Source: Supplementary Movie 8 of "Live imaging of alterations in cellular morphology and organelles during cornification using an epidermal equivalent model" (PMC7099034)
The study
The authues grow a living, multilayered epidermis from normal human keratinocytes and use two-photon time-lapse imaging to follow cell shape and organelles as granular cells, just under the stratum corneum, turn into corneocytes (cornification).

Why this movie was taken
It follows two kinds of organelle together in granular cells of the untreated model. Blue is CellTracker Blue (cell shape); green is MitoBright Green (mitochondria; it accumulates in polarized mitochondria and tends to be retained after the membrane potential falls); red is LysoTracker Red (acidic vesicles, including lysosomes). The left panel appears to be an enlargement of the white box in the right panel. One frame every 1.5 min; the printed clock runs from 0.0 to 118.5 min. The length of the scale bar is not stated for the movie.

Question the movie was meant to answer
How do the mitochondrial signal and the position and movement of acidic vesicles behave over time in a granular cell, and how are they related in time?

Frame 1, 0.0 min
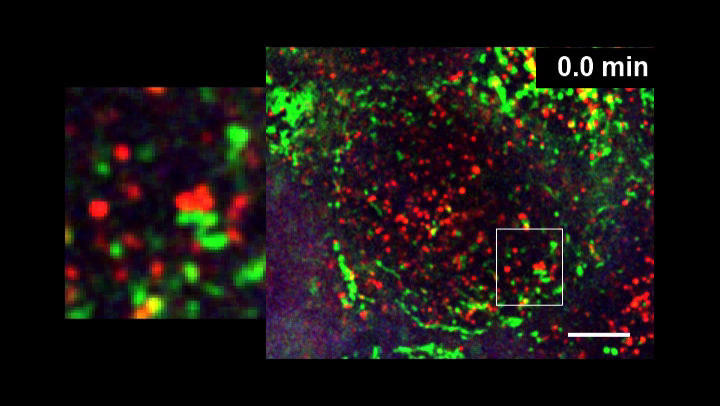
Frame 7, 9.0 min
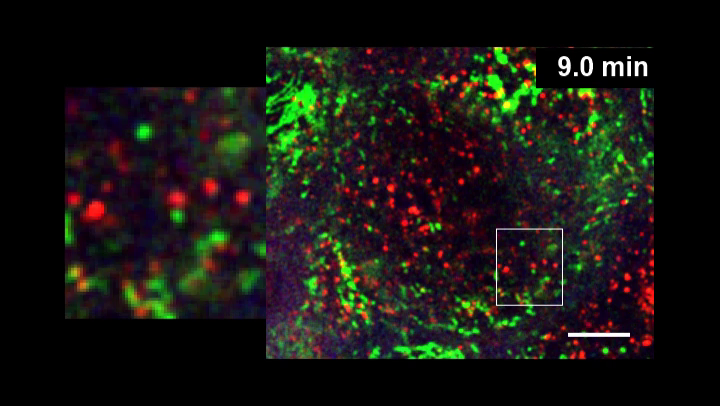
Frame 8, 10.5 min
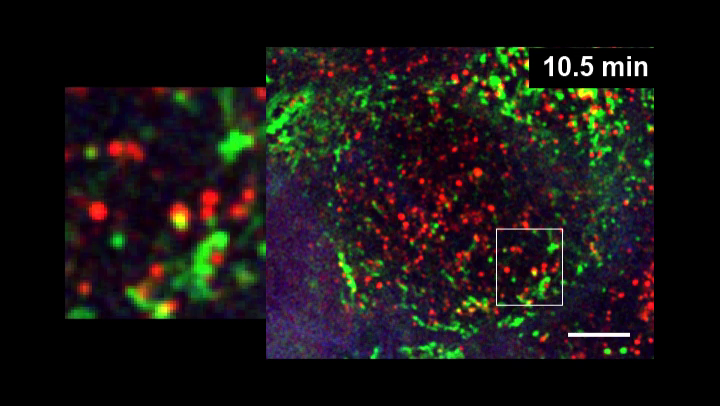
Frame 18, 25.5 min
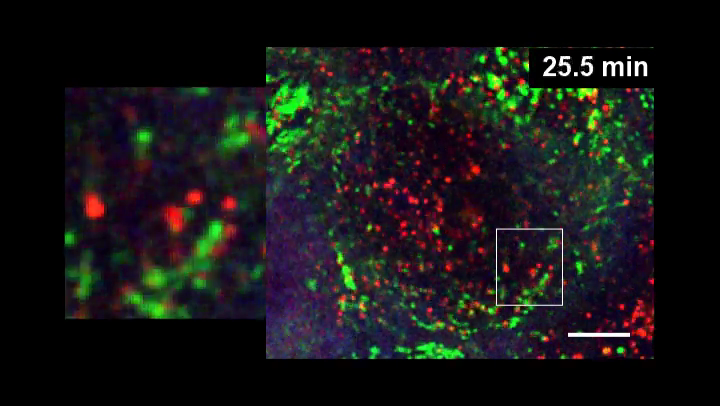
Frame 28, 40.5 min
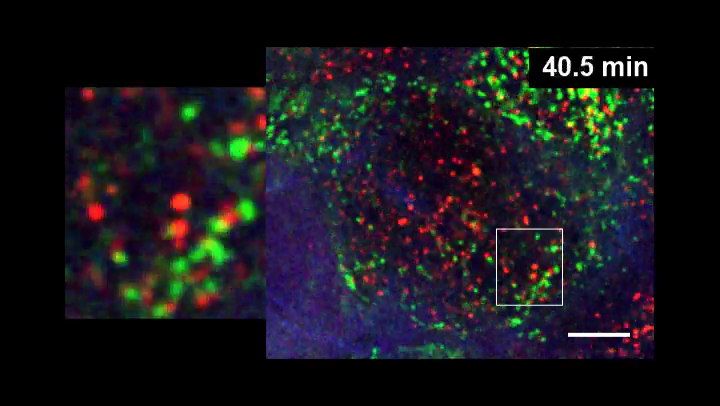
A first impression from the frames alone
A subset of acidic vesicles appears parked long before the general arrest, and two of them are the last to keep LysoTracker. Frames: a bright vesicle occupies nearly the same left site in the enlarged region from 0 min to the end. Another occupies nearly the same central site from about 10.5 min onward. A bright vesicle in the upper-central interior also recurs at one site from 0 min until about 73 min. Smaller vesicles around them move and regroup before 54 min. The left and central ones are the two late survivors; the upper-central one is lost around cell refilling. Inference: granular cells may contain an anchored acidic population, perhaps mature lysosomes or autolysosomes, that holds protons longer than the mobile vesicles. It would also explain why the vesicle-mitochondrion pair at 10.5-22.5 min hardly travelled. Caveat: identity between frames is not certain, and both enlarged vesicles dim together at 49.5 min.

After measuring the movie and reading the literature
One acidic vesicle parks before the general freeze
In a skin cell turning into a dead barrier cell, one bright acidic vesicle sat almost still for the whole two-hour movie while most others moved, but being still beforehand did not clearly make vesicles keep their acid-dye signal longer.

The tests that would decide the main inference, namely ratiometric pH, a lysosome label and z-stacks, cannot be run on these files, and the survival test that can be run is weak and mixed.

Granular keratinocytes carry many fast acidic vesicles that freeze together just before the cell changes shape. Were some parked long before, and did those keep their LysoTracker longest?

One of the three named vesicles is clearly parked. The left one was found in 80 of 80 frames within about 0.1 um, and its squared displacement barely grows over 24 min; the movie does not drift. The upper one is loosely confined. The central one moves, leaves its site in several frames and settles only with the general arrest. In Movie 5 a large vesicle by the nucleus stays near one site for 320 min.

Is stillness tied to brightness? Raw data say so in four cells, but faint spots are also harder to re-find. Using arrested spots as a control, the trend survives clearly in two of four cells (main and Movie 5), is non-monotone in siFLG and cannot be tested in siNC. Brightness only stands in for size; drag or tethering is untested.

Does stillness predict survival? Late detection follows brightness (rho 0.55) more than residency (0.31), and only 3 of 12 late survivors had been residents. Yet among the brightest quarter, residents were detected late more often (0.63 against 0.36). When signal is expressed as the fraction kept, residency has rho 0.24 in the main cell and 0.23 in Movie 5, with nearly equal medians (0.27 and 0.23; 0.24 and 0.22), nothing in siNC, and the reverse in siFLG near the signal floor. Brightness does not predict that fraction either. The two enlarged vesicles are not the only late sites in the cell. Clipping and the rise in background at refilling make late brightness a poor pH readout.

The paper says 'most' vesicles moved and suggests late loss reflects dye leakage or rising pH. Fig. 2e shows a large vesicle overlapping itself before arrest, without comment. Supplementary Fig. 5 adds nothing on mobility. Less diffusion of enlarged lysosomes is known (PMC3908945), as is an anchored, more acidic perinuclear pool (PMC12864862).

Conclusion: parked bright vesicles exist before arrest (one in this cell, one in Movie 5), probably an ordinary size and crowding effect (about 60%). A special acid-holding class is unproven (about 10%).

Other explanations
1) Distinct anchored, proton-holding class (first reader). For: flat MSD of the left vesicle; partial rho 0.26 and 0.20; top-quartile difference; retained-fraction rho 0.24 (main). Against: 3 of 12 late survivors were residents; retained medians nearly equal (0.27 vs 0.23; Movie 5 0.24 vs 0.22); reversed in siFLG. Decisive tests (ratiometric pH, LAMP1, z-stacks) cannot be run here. About 10%.
2) Trend is only detection noise in faint spots. For: arrested spots show a similar slope (0.47 to 1.00). Against: ratio still rises 0.30 to 0.51 and 0.33 to 0.62. About 20% as the whole explanation of the trend; does not touch the left vesicle.
3) Different vesicles visiting one site. Left: unlikely (80/80, steady contrast before frame 34; under 5%), although 1.5 min sampling cannot exclude it. Central before frame 37: likely (about 60%).
4) Other layer or fixed debris. Left is nearly pure red (177/21/9), arguing against broadband autofluorescence; depth untested. About 8%.
5) Focus, flattening or refilling sets late brightness: rebound at frame 52 and in Movie 5. Contributes, about 50%; does not explain early immobility.
6) Drift or overlay: excluded.

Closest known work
Nearest: PMC7099034 (source, opened), Fig. 2e shows a large vesicle still before arrest. Left as new: the tracked 118.5 min immobility of one vesicle and a largely negative survival test. PMC3908945 (opened passages): enlarged lysosomes diffuse less in proportion to diameter, active transport unchanged; same principle, monkey kidney epithelial cells, no cell death. PMC12864862 (opened passages): perinuclear lysosomes are more acidic and less mobile through an ER anchor; not in keratinocytes, and nuclear position of the left vesicle is untested here (no nuclear label). PMC10744242 (opened passages): corneoptosis review, lysosomes thought to rupture; no resistant subset in passages read. PMC12279859, PMC8387949 (abstracts only): lamellar bodies are lysosome-related, so the red spots may be mixed.

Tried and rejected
Checks let box corners or the printed clock count as spots; masked in checks. My first claim that the brightness-stillness relation held in all four cells was withdrawn after the arrested-spot control. My first claim that Movie 11 shows residency adds nothing was weakened: siNC has few spots (N 51, 2-3 mobile bright ones) and siFLG is at a signal floor (0 of 137 spots survive late). Central vesicle as early parked: rejected. Drift: rejected.

